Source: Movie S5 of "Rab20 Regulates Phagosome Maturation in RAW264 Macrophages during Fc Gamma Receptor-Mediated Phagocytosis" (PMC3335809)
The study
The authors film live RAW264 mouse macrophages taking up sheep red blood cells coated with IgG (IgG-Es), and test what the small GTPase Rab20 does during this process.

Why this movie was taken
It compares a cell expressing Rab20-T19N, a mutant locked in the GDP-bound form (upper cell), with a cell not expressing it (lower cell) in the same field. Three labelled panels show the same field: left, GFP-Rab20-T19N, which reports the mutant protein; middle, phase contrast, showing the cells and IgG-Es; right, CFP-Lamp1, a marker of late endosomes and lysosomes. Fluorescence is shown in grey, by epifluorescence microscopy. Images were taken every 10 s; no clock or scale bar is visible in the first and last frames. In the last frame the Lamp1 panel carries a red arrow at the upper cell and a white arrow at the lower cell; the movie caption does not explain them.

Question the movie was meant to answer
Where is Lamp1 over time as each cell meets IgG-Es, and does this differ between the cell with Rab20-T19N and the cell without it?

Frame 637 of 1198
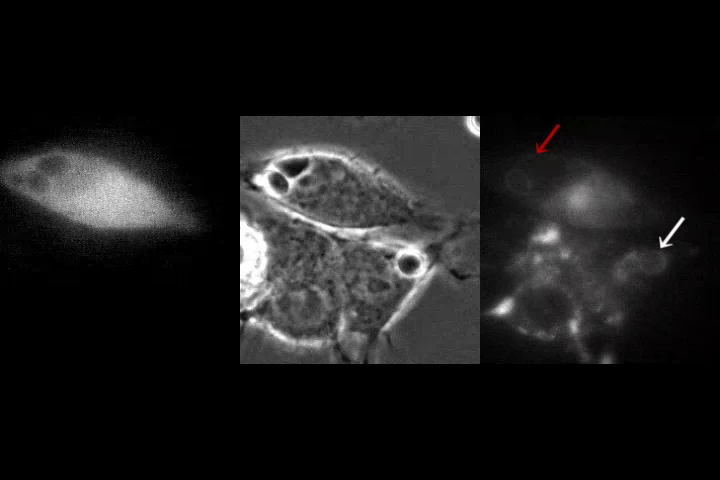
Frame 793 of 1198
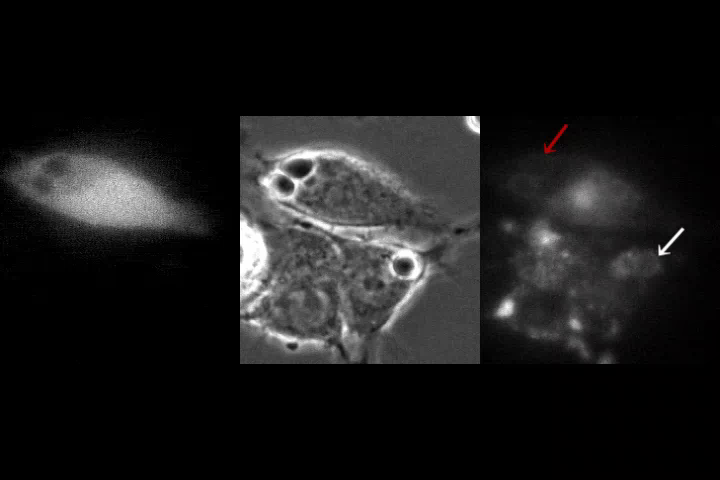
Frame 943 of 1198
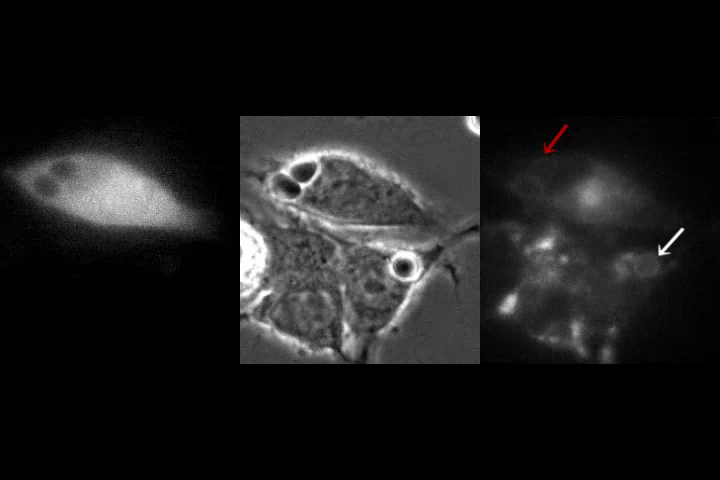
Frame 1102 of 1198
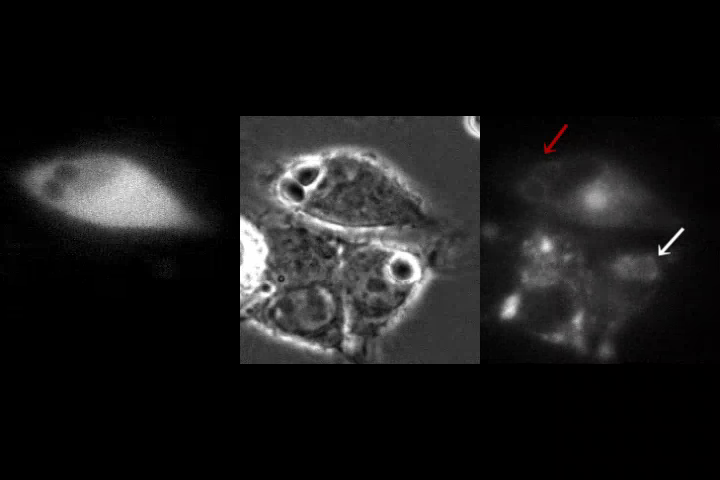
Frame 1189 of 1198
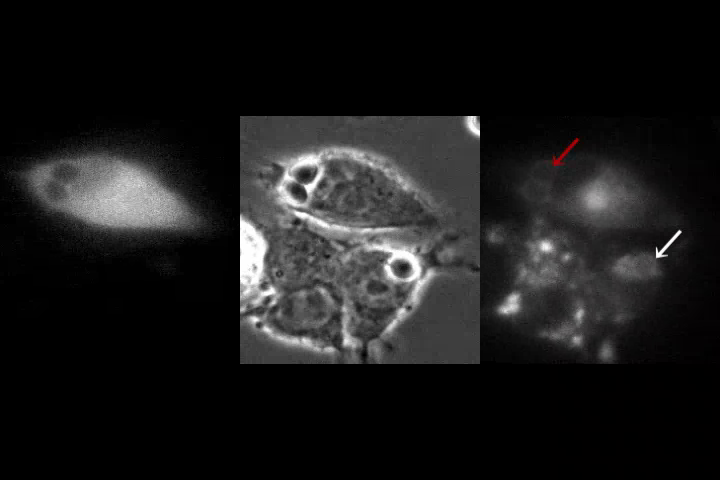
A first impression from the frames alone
A phase-bright vacuole fades as the older phagosome beside it broadens: possible fluid transfer by fusion. Seen: a small phase-bright, GFP-excluding body appears at the cell tip, against the older compartment, around 580 to 637 and stays there through about 815. It weakens by 883 and is not distinct at 917. Over the same interval the older compartment changes from a small oval to a broader one, and the enlarged part on the side where the vacuole sat is greyer than the dense core. Inference: a macropinosome-like vacuole may have emptied into the phagosome, leaving a fluid space beside the red cell. Membrane and fluid delivery would then continue in a cell with inactive Rab20, from a source other than lysosomes. The notes treat the vacuole and the swelling as separate events. Rotation of the red cell, or the tip retracting into a different focal plane, could look the same.

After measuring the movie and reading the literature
Bright vacuole fades as phagosome image broadens
In one macrophage a small bright vacuole fades and the dark image of an eaten red blood cell beside it abruptly doubles in area, but the area had risen twice before without any vacuole being lost and later fell again, so a change in the red cell's orientation or shape fits better than fluid poured in from the vacuole, which could not be tested directly.

The decisive tests, a fluid dye, a membrane marker on the vacuole and 3D volume, cannot be run on these files. What follows comes from one vacuole and one phagosome in one cell.

The upper macrophage, expressing Rab20-T19N, holds two eaten red cells at its tip. A small bright body that excludes GFP appears beside the older one at frames 557-559, as a fluid vacuole would. It later fades, and the older phagosome broadens. Both changes are real: dark area is 203 square pixels at 887, 240 at 897 and 383 at 907, against a usual image-to-image change of 10.

Timing does not settle the cause. The vacuole's GFP hole is undetectable from 827, 50-80 seconds before the step, but its last dips are near the method's floor. A bright phase peak at its site persists until 897 and falls in the same step. That peak could be the vacuole or the phagosome's halo.

Three results favour a change in the red cell itself. First, the dark area rose three times, at 371-411, 501-559 and 887-937, and only one of three rises accompanied vacuole loss, though that one was the largest and fastest; it later fell back. Second, the Lamp1 ring was already wider (10.3 px) than the dark body (8.0), which afterwards nearly filled it. Third, fluid should look bright, yet summed darkness doubled and the core darkened. Tilt or shape change inside the phagosome is the inference, at about 60%.

Against this reading, GFP-hole and Lamp1 radii rose by 10-13%, about what a vacuole of 6-7 px radius would add. The newer phagosome's GFP radius shifted as much in the opposite direction, so this rise is weak evidence for either side. Fusion remains possible, at about 15%.

Lysis fits less well. In one phagosome each in movies S4 and S1, both in wild-type Rab20 cells, the red cell lost its halo, but its interior became paler and did not recover. Those two events show that a red cell's phase appearance can change without inactive Rab20. The paired event was found in none of the four other movies, on coarse inspection, and none of them is a T19N movie.

Figure 5 shows this field but marks only the newer phagosome, and the text read does not discuss the event. Macropinosome-phagosome fusion is already documented in Dictyostelium, and macropinosome shrinkage is an ordinary fate for the vacuole. What would be new, such fusion in a Rab20-T19N macrophage, is not shown.

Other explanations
1) Fusion/fluid transfer (first reader), about 15%. For: adjacency; the site's bright peak drops in the same step; a vacuole of radius 6-7 px would raise the Lamp1 radius from 10.5 to 11.1-11.5 and GFP from 8.7 to 9.6-10.0, near the rise seen. Against: GFP hole undetectable 50-80 s earlier (weak); the dark body would reach only 9.0-9.5 px, not 11.1; summed darkness doubles; 2 of 3 rises had no vacuole loss; the broad form reverses. No merging neck was seen.
2) Swelling or lysis of the red cell, about 12%. For: sudden halo loss with a broader disc, as in S4 (halo 232 -> 130) and S1 (area 290 -> 450-470, halo 196 -> 151). Against: those interiors became paler (24 -> 60; 54 -> 77) and did not recover, whereas here the core darkened and the oval, haloed form returned. S4 outlines are unreliable after halo loss.
3) Tip shape or focal section change, about 13%. For: the tip retracts; the newer phagosome shrinks at the same time in both area and GFP radius. Against: no jump in the focus metric.
Vacuole fate on its own: shrinkage, opening to the outside and leaving focus cannot be told apart.

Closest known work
Nearest: PMC13143211 (opened, a check, passages): macropinosomes dock and fuse with phagosomes in Dictyostelium, PIKfyve-dependent, shown with reporters. Same kind of event as claimed; differs in organism, cargo (yeast) and proof. What would be left as new is the same event in a Rab20-T19N macrophage, which is not shown here.
PMC5432432 (opened, a check, passages): wild-type Rab20 expression enlarges M. tuberculosis phagosomes by fusion with Rab20-positive endosomes; different genotype and cargo, shown by fluorescence.
PMC4004979 (opened, a check, passages): in RAW264.7 cells T19N accelerates early maturation, opposite to the source paper; macropinosome transfer does not appear in the passages read.
PMC9203271 (opened, a check, passages): macrophage macropinosomes shrink by ion and water efflux, an ordinary reason for the vacuole's loss.
PMC5586347 (opened, a check, passages): maturation of phagosomes holding IgG-opsonised red cells; nothing on their phase appearance in the passages found.
PMC10097772 (abstract opening in search only): haemolysing red cells shrink, swell and contract; relevant to the lysis rival.

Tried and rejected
Timing as a decisive test was dropped on review: the GFP hole is lost 50-80 s before the step, but late GFP dips are near the floor and the bright phase peak persists to 897. Threshold segmentation failed and was replaced by ray tracing, which is unreliable on this phagosome before about frame 300. Vacuole phase width merges with the halo after 639. First tracing of S1 and S4 missed the phagosomes and was repeated. Newer-phagosome Lamp1 radii were ignored (neighbours, overlay arrow). In S1 frames 401-481 (looked at only) a small ringed vacuole may join a phagosome in a wild-type Rab20 cell; a lead, not measured.

